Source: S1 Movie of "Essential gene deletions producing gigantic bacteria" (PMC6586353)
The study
The authors delete essential genes in the Gram-negative bacterium Acinetobacter baylyi by natural transformation, replacing each gene with a kanamycin resistance marker, and examine the cells that result. They focus on genes needed to make peptidoglycan, the cell wall mesh.

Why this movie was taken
It follows live cells after deletion of murA, which encodes the first step of peptidoglycan precursor synthesis. Wild-type cells (MAY101) were mixed with a ΔmurA::kan PCR fragment and spotted on a 2% agarose pad of minimal-succinate protective medium (0.4 M sucrose, 10 mM magnesium sulfate) with 20 µg/ml kanamycin. Typically 5–10% of cells take up such a deletion; untransformed cells are kanamycin sensitive. The field starts with two main cells, one at the center and one at upper right. Single panel, no fluorescent marker; the caption says brightfield (the frames resemble phase contrast). 30 °C, one image every 2 min for 10 h; the file may repeat frames. No clock or scale bar is visible in the frames supplied.

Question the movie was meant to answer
What happens to the growth, division and shape of individual cells over time after transformation to delete murA?

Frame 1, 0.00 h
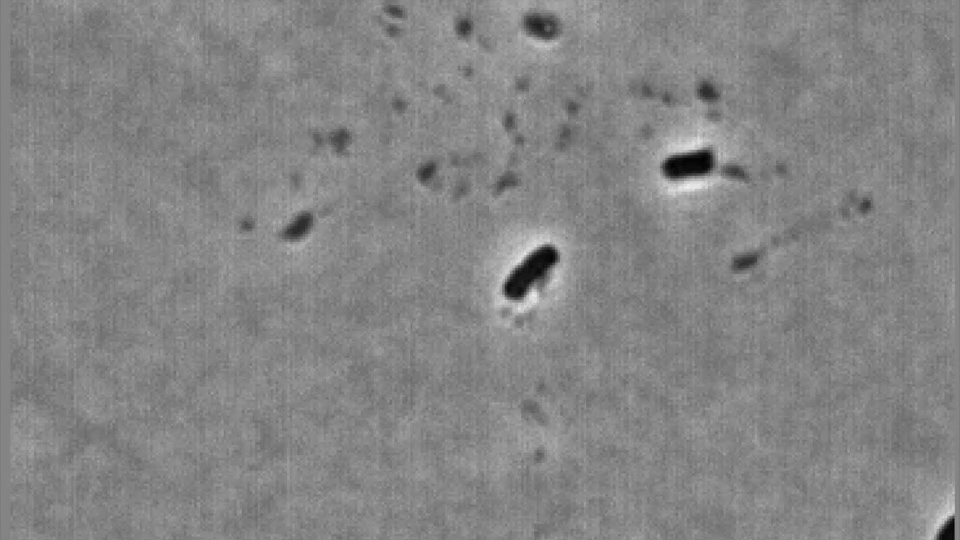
These *Acinetobacter baylyi* cells are still walled, turgid rods, with nothing yet in their shape to show which of them has lost murA. The central cell is an elongated rod and its neighbour a shorter one; both are uniformly dense with smooth, straight sides and rounded ends, so envelope and cytoplasm look intact. A third cell is cut off at the field's edge.

In Gram-negative bacteria generally, the thin peptidoglycan mesh holds the rod shape against turgor. MurA begins its supply by transferring enolpyruvate from PEP onto UDP-GlcNAc; later steps yield lipid II, which is inserted along the side wall for elongation and at midcell for septation.

A competent cell imports the ΔmurA::kan DNA as a single strand and recombines it into the chromosome, swapping murA for kanamycin resistance. Existing MurA enzyme and precursors should persist and then run down by dilution, turnover and use, so the phenotype should lag behind the genotype. Kanamycin, which disrupts translation, should stop untransformed cells, making continued growth the first clue to transformation. Sucrose and magnesium lower the osmotic load and steady the membranes, probably letting weakened cells survive longer. The movie therefore asks whether growth, division and rod shape fail together or separately as wall synthesis starves.

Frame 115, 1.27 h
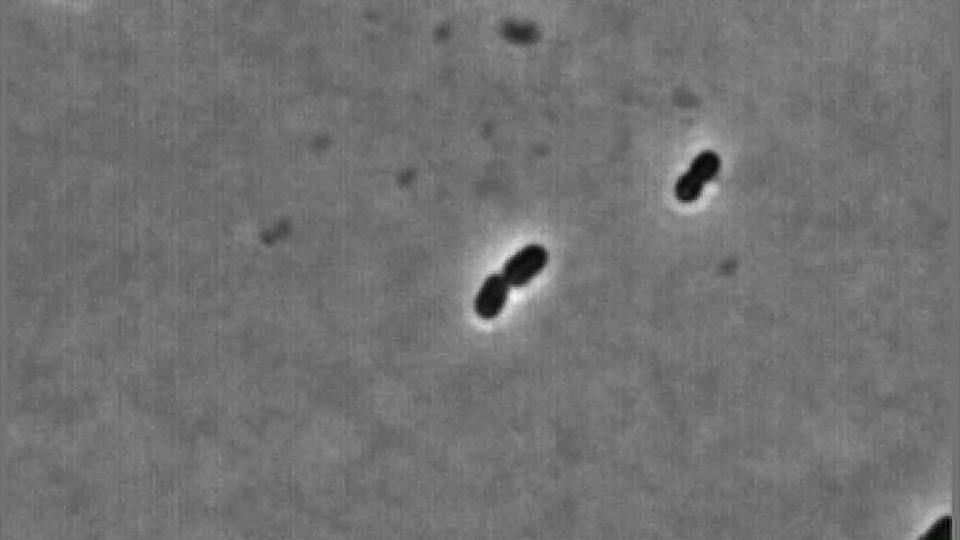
The central cell is still building wall: it lengthens by roughly 40%, begins to constrict at midcell by about 0.6 h, and by 1.27 h is pinched into two nearly separate, slightly angled halves. Brightfield cannot show whether the septum has closed, but each half is dense, straight-sided and round-ended. Septal and side-wall synthesis both need lipid II, so if this cell has lost murA, it is probably using leftover MurA and precursors.

The shorter neighbour pivots early on the pad and lengthens by about a fifth until about 0.8 h. It then stops, and shortens slightly as a shallower waist slowly deepens. Its division machinery, organised by FtsZ in bacteria generally, therefore still narrows the envelope after net elongation has stalled. Kanamycin arrest of an untransformed cell would fit, with existing proteins carrying constriction forward; slower growth or early wall depletion are alternatives. The central cell's continued growth makes it the likelier transformant, but one division is not proof, since kanamycin may act slowly. Neither cell bulges yet, consistent with a phenotypic lag.

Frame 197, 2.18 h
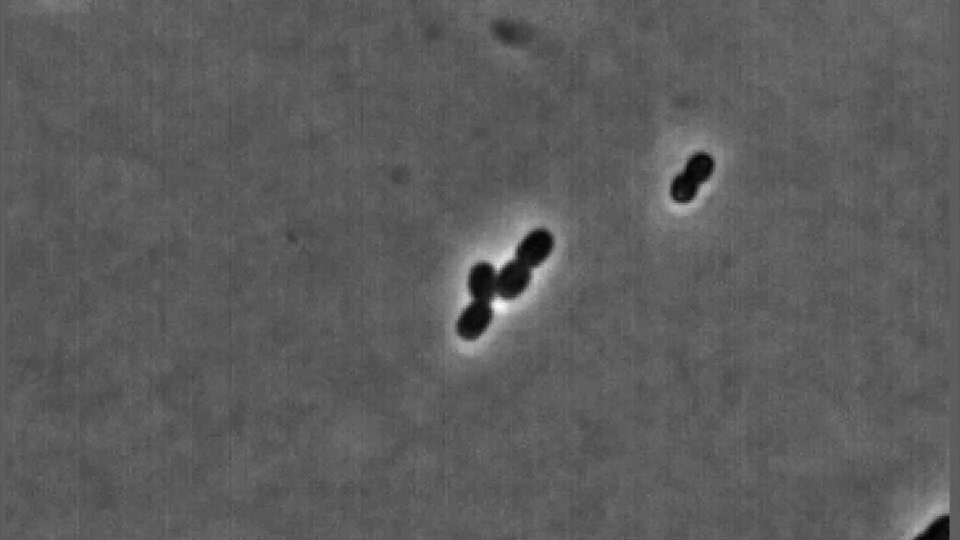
The central lineage completes most of a second division round, so it is still supplying wall precursor for both elongation and septation. Both sisters lengthen. The one nearer the neighbour shows a waist by about 1.57 h and the other by about 1.73 h, roughly one hour after the first constriction. By 2.18 h there are four short, plump, dense cells, still touching at narrow junctions; septum closure remains unresolved. Continued growth pushes the inner cells sideways past each other, bending the chain.

The neighbour stays the same length while its waist deepens slightly, strengthening the case for kanamycin arrest. The contrast makes the central cell a stronger transformant candidate. Both sisters' growth suggests that both inherited the marker, or that one is living on inherited resistance enzyme. If murA is gone, each division probably dilutes the remaining MurA. The ovoid shape may be early loss of side-wall synthesis, but newly divided *Acinetobacter* are naturally short, so it is not yet a clear defect.

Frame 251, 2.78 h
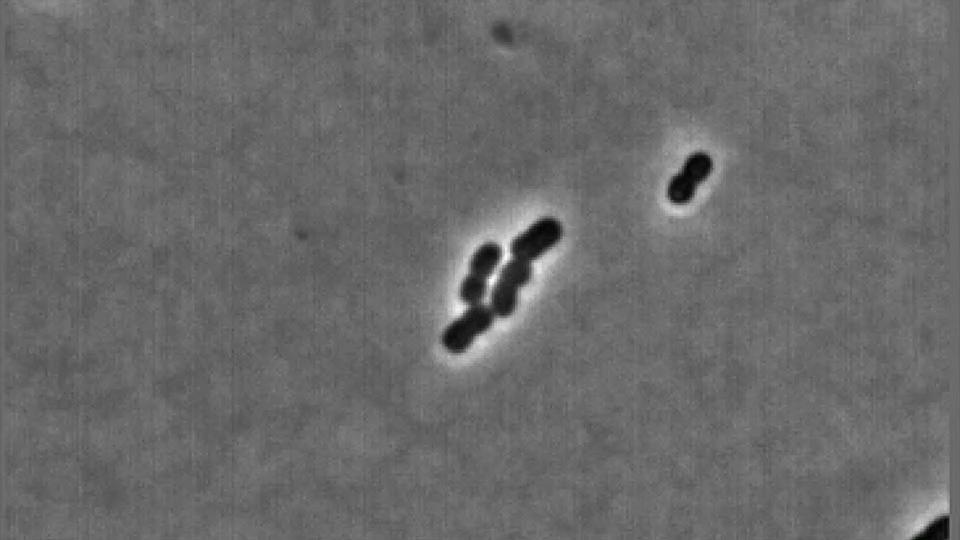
The central lineage is still supplying wall precursor for both elongation and septation, and its four cells keep growing as rods. All four lengthen, and the inner pair starts a third round of constriction by about 2.58 h, roughly an hour after the last, so the division rhythm has not slowed. The outer cells show shallower waists by 2.78 h.

The inner cells look knobbly and less dense, and the inner halves of the outer cells look slightly pinched. This is weak evidence for thinning wall: the cells now lie side by side, and the bright halos of close neighbours shrink and lighten an outline, while apart from its waist and crowded inner tip, the outer cell nearest the neighbour keeps nearly the same width along its length. If lipid II were already scarce, new wall should widen, bulge or fail to close a septum, and no cell does so. The lineage is therefore still inside the phenotypic lag, whether or not murA is gone.

The neighbour is unchanged, still consistent with kanamycin arrest. With all four central cells growing, inherited resistance throughout the lineage looks more likely.

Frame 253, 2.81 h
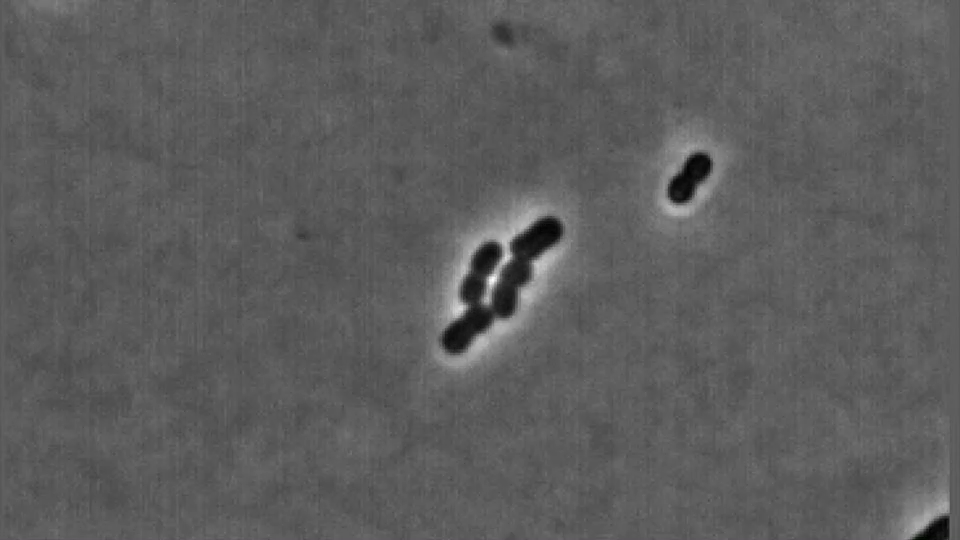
The central lineage shows no resolvable step in growth or division over these roughly two minutes, as expected for cells dividing about once an hour: each would lengthen by only a few percent. All four cells keep their waists and their contacts, and none bulges, bursts or abruptly loses contents, so their envelopes are still holding turgor.

The paler, knobbly inner pair looks the same, which fits cells crowded within each other's halos at least as well as a change in wall, and gives no sign that MurA is depleted. The whole field dims slightly, so small changes in cell darkness here say nothing about cytoplasmic density. The neighbour keeps its length and waist, still consistent with kanamycin arrest.

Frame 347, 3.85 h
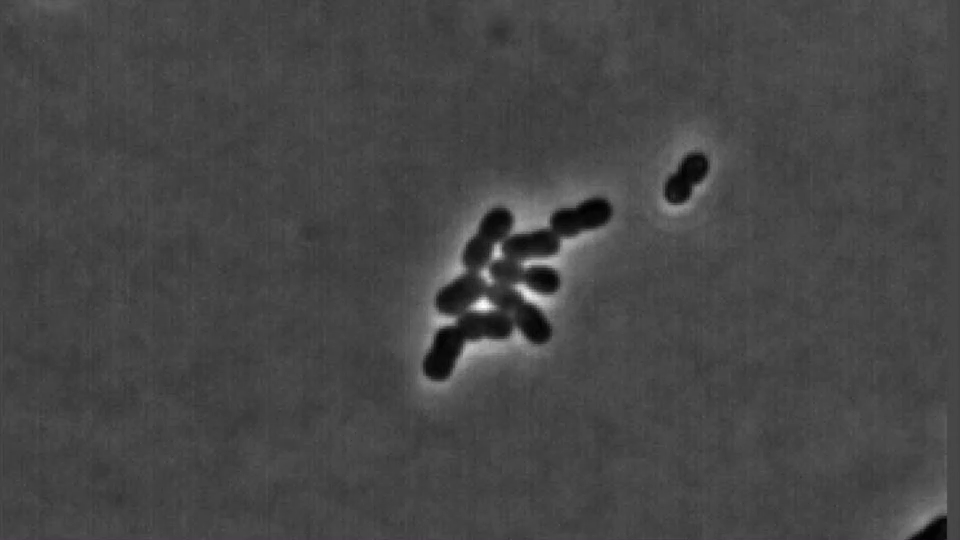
The central lineage still makes enough wall to double again. The four cells finish their third division by about 3.15–3.33 h, all eight daughters lengthen, and several, including the outermost cell nearest the neighbour, show new waists by 3.67–3.85 h. That is again about an hour after the previous round, so neither growth nor division has visibly slowed. If murA is gone, inherited MurA would now be roughly eightfold diluted per cell, apparently still sufficient.

Most daughters are fairly regular short rods. The two cells splaying outward from the inner pair have wide, dense outer ends and paler, thinner inner ends; this may be uneven wall growth, or tilt and halo from crowding. Elongation against still-attached siblings probably buckles the chain into this fan.

Four of the eight cells descend from each daughter of the first division, and nothing in their shape yet separates the two halves of the pedigree. No cell balloons or lyses. The neighbour remains arrested, so shared resistance throughout the central lineage becomes more likely, but loss of murA is still unproven.

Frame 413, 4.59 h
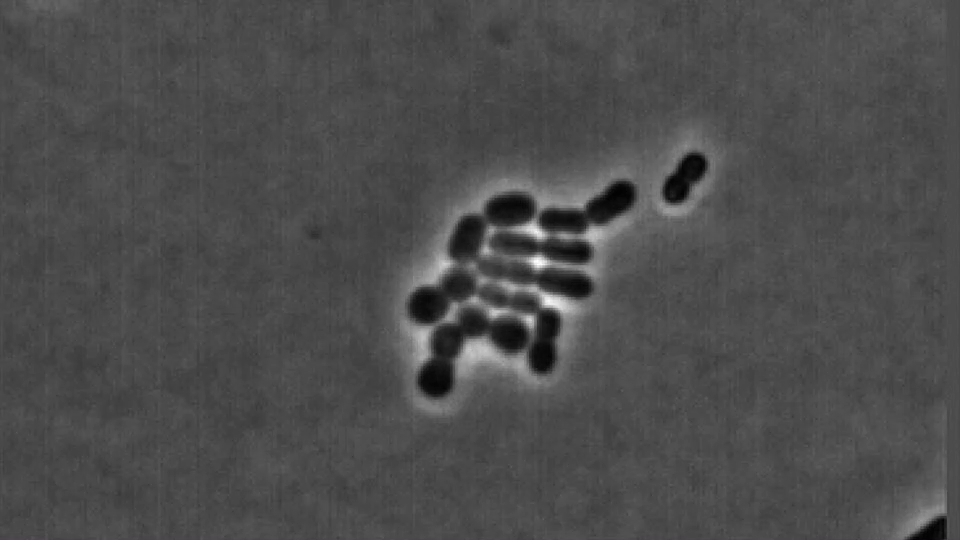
Part of the central lineage now loses its rod shape, the first strong sign of wall-precursor shortage. The eight cells finish a fourth division by about 4.22 h, giving sixteen. On the side away from the neighbour, the daughters of three adjacent cells become round rather than elongating: the outer ends swell from about 4.10–4.22 h, and by 4.59 h all six are spheres or nearly so. They probably can no longer make enough side wall to direct growth lengthwise, yet they completed septation, so rod shape fails before division does.

The change follows the pedigree. All six spheres, and the two wide, oval cells at the upper left, descend from one daughter of the first division; all eight descendants of the other daughter are still rods, and some constrict again by 4.47–4.59 h. Random sharing of MurA at each division should scatter the phenotype across both halves, so a difference fixed at the first division is likelier. The deletion may have been inherited fully by one daughter only, with the rod half still carrying an intact murA copy; a lopsided first partition of MurA could also do it.

No cell has lysed, and the neighbour stays arrested.

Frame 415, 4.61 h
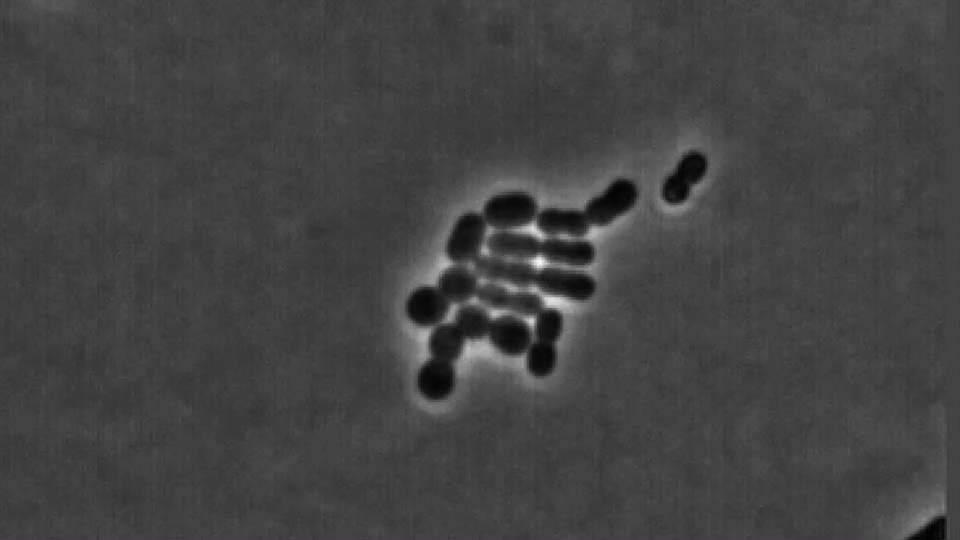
The central lineage shows no resolvable growth or new division over this interval of about two minutes, so the split between rounded and rod-shaped relatives persists. The six rounded cells stay smooth-edged and keep their contents, with no sudden further swelling or bursting. Their envelopes are therefore still containing turgor. Rounding here is a loss of directed side-wall growth rather than immediate envelope failure, probably helped by residual peptidoglycan, the outer membrane and the sucrose-magnesium medium.

Faint waists look a little clearer in the rods nearest the neighbour, including the outermost cell. Septation may be starting there, but the difference is too close to focus variation to count as an event. If these waists deepen, they would support continued septal wall synthesis in cells that still hold rod shape. The neighbour keeps its length and waist, so its arrest continues to contrast with the growing lineage.

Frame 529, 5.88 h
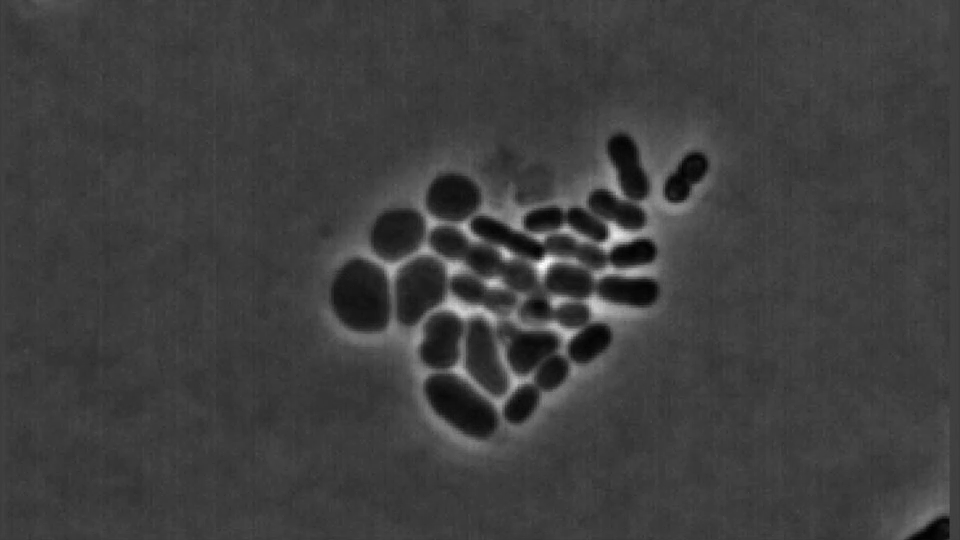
The central lineage now separates into two fates along its pedigree. The wide upper-left cells constrict once more by 5.03 h and their daughters are round by 5.24 h, so every descendant of one first-division daughter has lost rod form, while the other half keeps a working rod cycle; one short inner rod there is widening by 5.88 h.

The two far-side spheres swell greatly without dividing and flatten against each other. The lowest sphere grows two lobes by about 5.6 h, then smooths into one long body by 5.75 h, so its groove was not a completed septum. A rounded neighbour sheds a small lobe that fades as the larger part turns angular. Division is therefore failing or badly placed while growth continues, probably with membrane expanding over sparse peptidoglycan.

The topmost swollen pair is dark at 5.72 h and a pale remnant by 5.75 h, the first clear lysis. Both lobes empty within one two-minute step, so they probably still shared cytoplasm or a failing septum. Sucrose and magnesium thus delay but do not prevent rupture.

The rods' faint waists became divisions. Their health, confined to one side of the pedigree, favours mixed genotype; unmutated relatives may survive on inherited resistance enzyme. The neighbour remains arrested.

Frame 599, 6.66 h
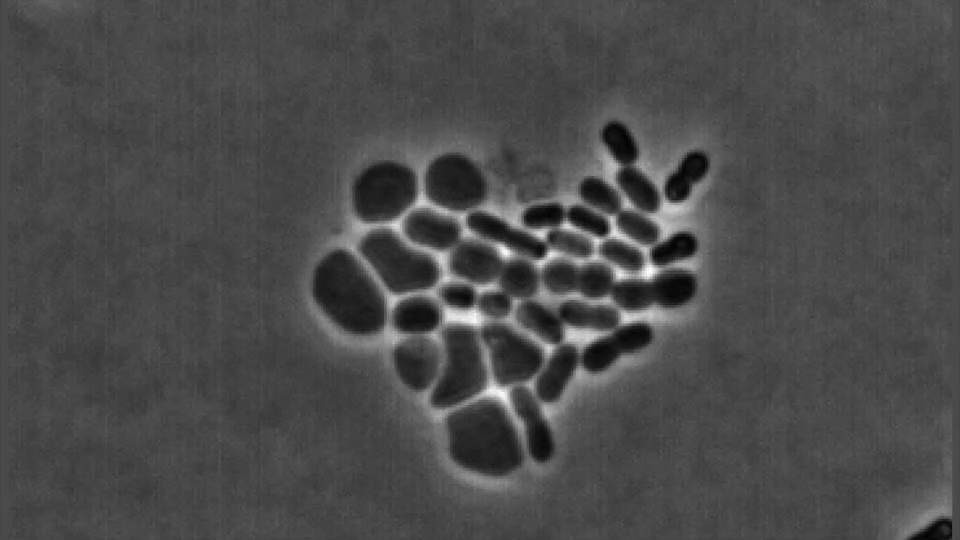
The wall-starved cells keep growing, and their weakened envelopes now take the shape of whatever space is open. The angular cells and the large cell beside them spread and press flat against each other, becoming polygons with nearly straight contacts. Intact rods resist such moulding, so little load-bearing peptidoglycan probably remains. I see no further lysis among the swollen cells.

Division is not lost all at once: a lobed far-side cell pinches into two rounded daughters by 6.14 h.

A second wave of shape loss reaches the interior. Two central cells become wide and ovoid, another rounds, and two broad cells nearer the neighbour pinch into round or plump lobes by 6.4–6.66 h. All descend from just one of the eight cells present at 3.3 h, while that cell's sister gives only rods. Its descendants change roughly three hours after its birth, a lag like that of the first group after the first division. This fits a cell that became purely mutant two divisions later better than uneven MurA dilution. In E. coli, new recessive mutations likewise take three to four generations to show and are inherited unevenly, because several chromosome copies must segregate [PMC5839593].

Other rods still lengthen and divide. The long rod and two short, dense ones beside the lysis remnants barely change; they may be unmutated siblings running out of resistance enzyme. The neighbour remains arrested.

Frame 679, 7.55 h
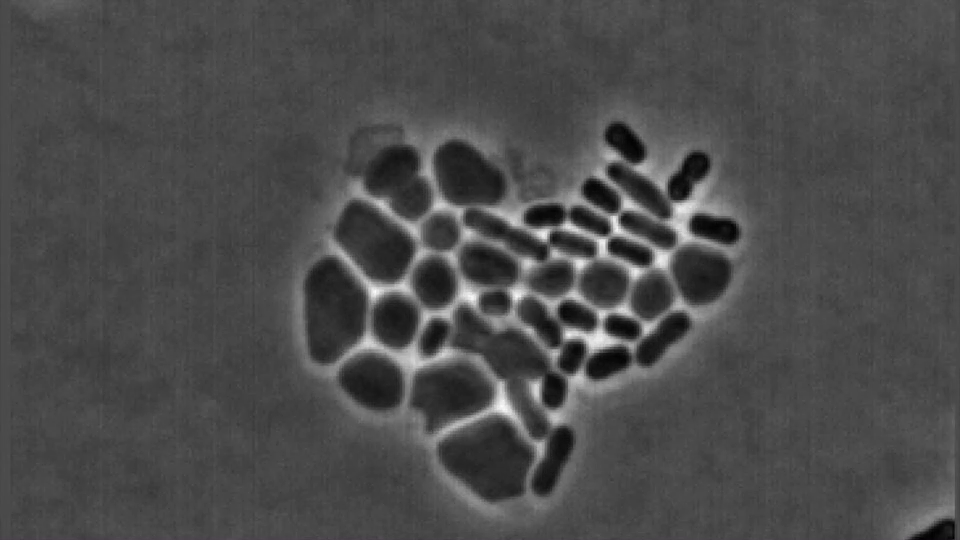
The wall-starved cells are now reaching the limit of their envelopes, while the rest of the lineage divides into slowly growing rods. One of the two upper far-side spheres enlarges until 7.04 h and is a pale ghost by 7.06 h, so it emptied within one two-minute step. The rounded daughters of its lower neighbour move into the space, so the packed colony was probably under compression.

Two polygonal cells turn ragged from about 7.5 h. The outer one develops a notched outer edge but stays as dark as before. The interior one abruptly throws a paler arm between smaller cells by 7.53 h; its body pales too but stays darker than the fresh ghost, so it probably thinned as it spread rather than lysed, though some leakage is possible. A soft envelope forced through the nearest gap would behave this way.

Septation outlasts shape here too: two wide interior cells pinch into round daughters by about 6.96 h. Swelling now takes in a whole row to the edge nearest the neighbour, all of it from the single late-changing subclone.

Several lower rods divide into short, dense daughters that barely lengthen, and the stalled rods beside the first ghost hardly change. These fit unmutated siblings losing inherited kanamycin resistance, although two upper rods still elongate. The neighbour stays arrested.

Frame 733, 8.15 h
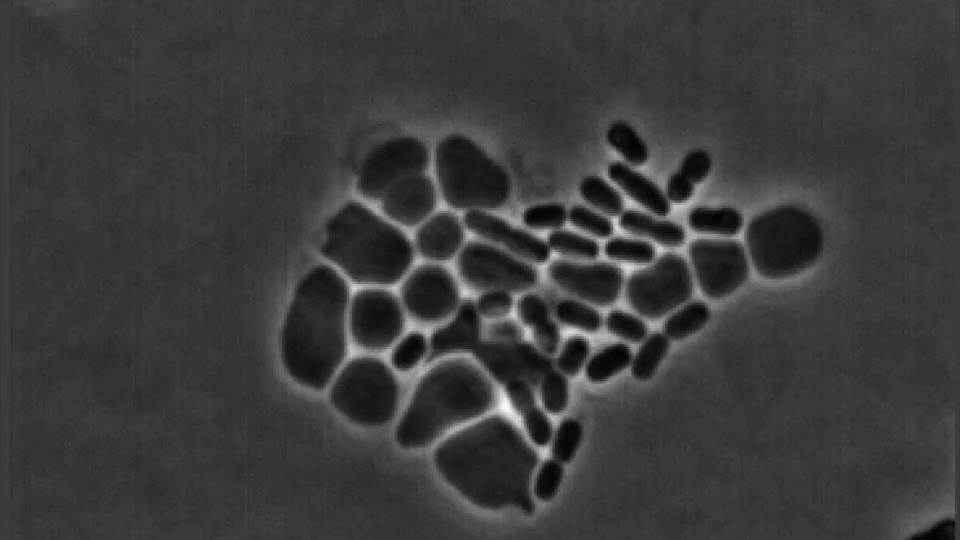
The wall-starved cells still generate pressure and keep intact envelopes, but they behave almost like fluid bodies. In the swollen row leading toward the neighbour, the cells enlarge and push against one another. The end cell deforms into a wedge, bends outward by 7.95 h, then by 8.05 h has popped free of the crowd and become round. The row still has four cells, so this is expulsion, not division. Rounding once unconfined suggests that membrane tension, rather than a patterned wall, sets its shape.

The large polygonal cell with the ragged outer edge becomes smooth again by 8.05 h and stays dense, so that edge had deformed or blebbed only locally. The interior cell that spread between its neighbours becomes two bodies by about 7.6 h, the extruded arm forming a triangle beside the parent, and both are dark by 8.15 h. E. coli lacking murA and grown as wall-free L-forms also deform, send out protrusions and then split without the division machinery [PMC4244569]; this may be the same process, although a thin bridge here could go unseen.

Similar notches appear in an upper far-side cell, and the bottom cell grows a pointed protrusion, perhaps by squeezing. I see no clear new lysis. Two lower-edge rods divide into short daughters, showing continued septation, while the upper stalled rods and the arrested neighbour hardly change.

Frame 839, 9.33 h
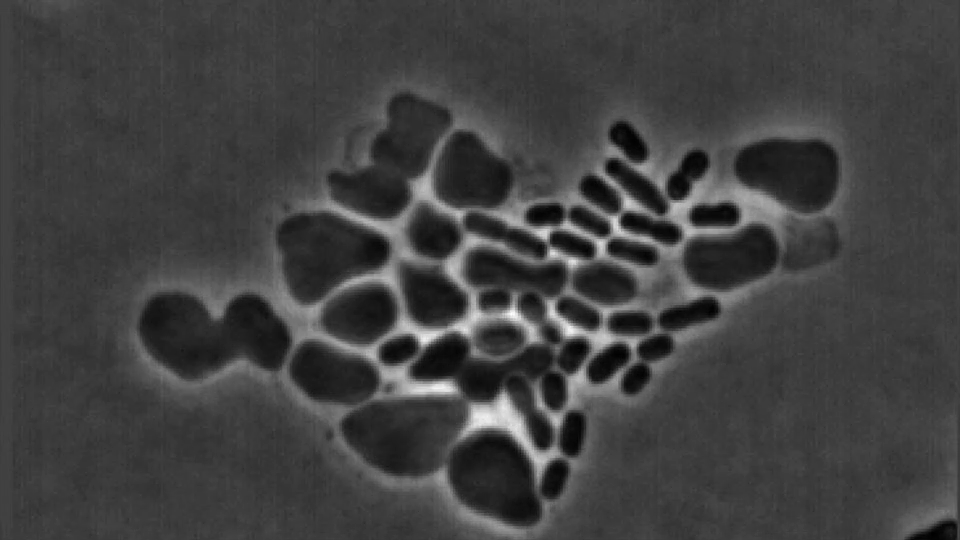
The wall-starved cells now lose containment one by one, while trapped pressure drives survivors out of the crowd. In the swollen row toward the neighbour, an inner cell is intact at 8.60 h and a pale patch by 8.62 h; a second is intact at 9.24 h and a faint ghost by 9.27 h. Each empties within one two-minute step, as expected when an envelope ruptures rather than leaks. Neighbours bulge into the gaps at once, and a small body that appeared in the row by 8.3 h survives beside the first ghost and enlarges.

The outermost far-side cell bulges outward from 8.35 h. At about 9.16 h a small knob appears on its free face, inflates through a neck over the next ten minutes while the parent side shrinks, and by 9.33 h forms a second broad lobe. This is herniation of cytoplasm through a weak spot, not septation: nothing constricts a pre-existing cell. Such protrusions are typical of wall-free E. coli lacking murA [PMC4244569].

Surrounding cells spread apart and round their outlines as crowding eases. Notches smooth out and the bottom cell's spike retracts, supporting reversible deformation, and the triangle split from the ragged interior cell rounds into a compact, dense ovoid. A broad interior cell lengthens into two unequal lobes, and a lower rod divides, but the upper stalled rods and the arrested neighbour barely change.

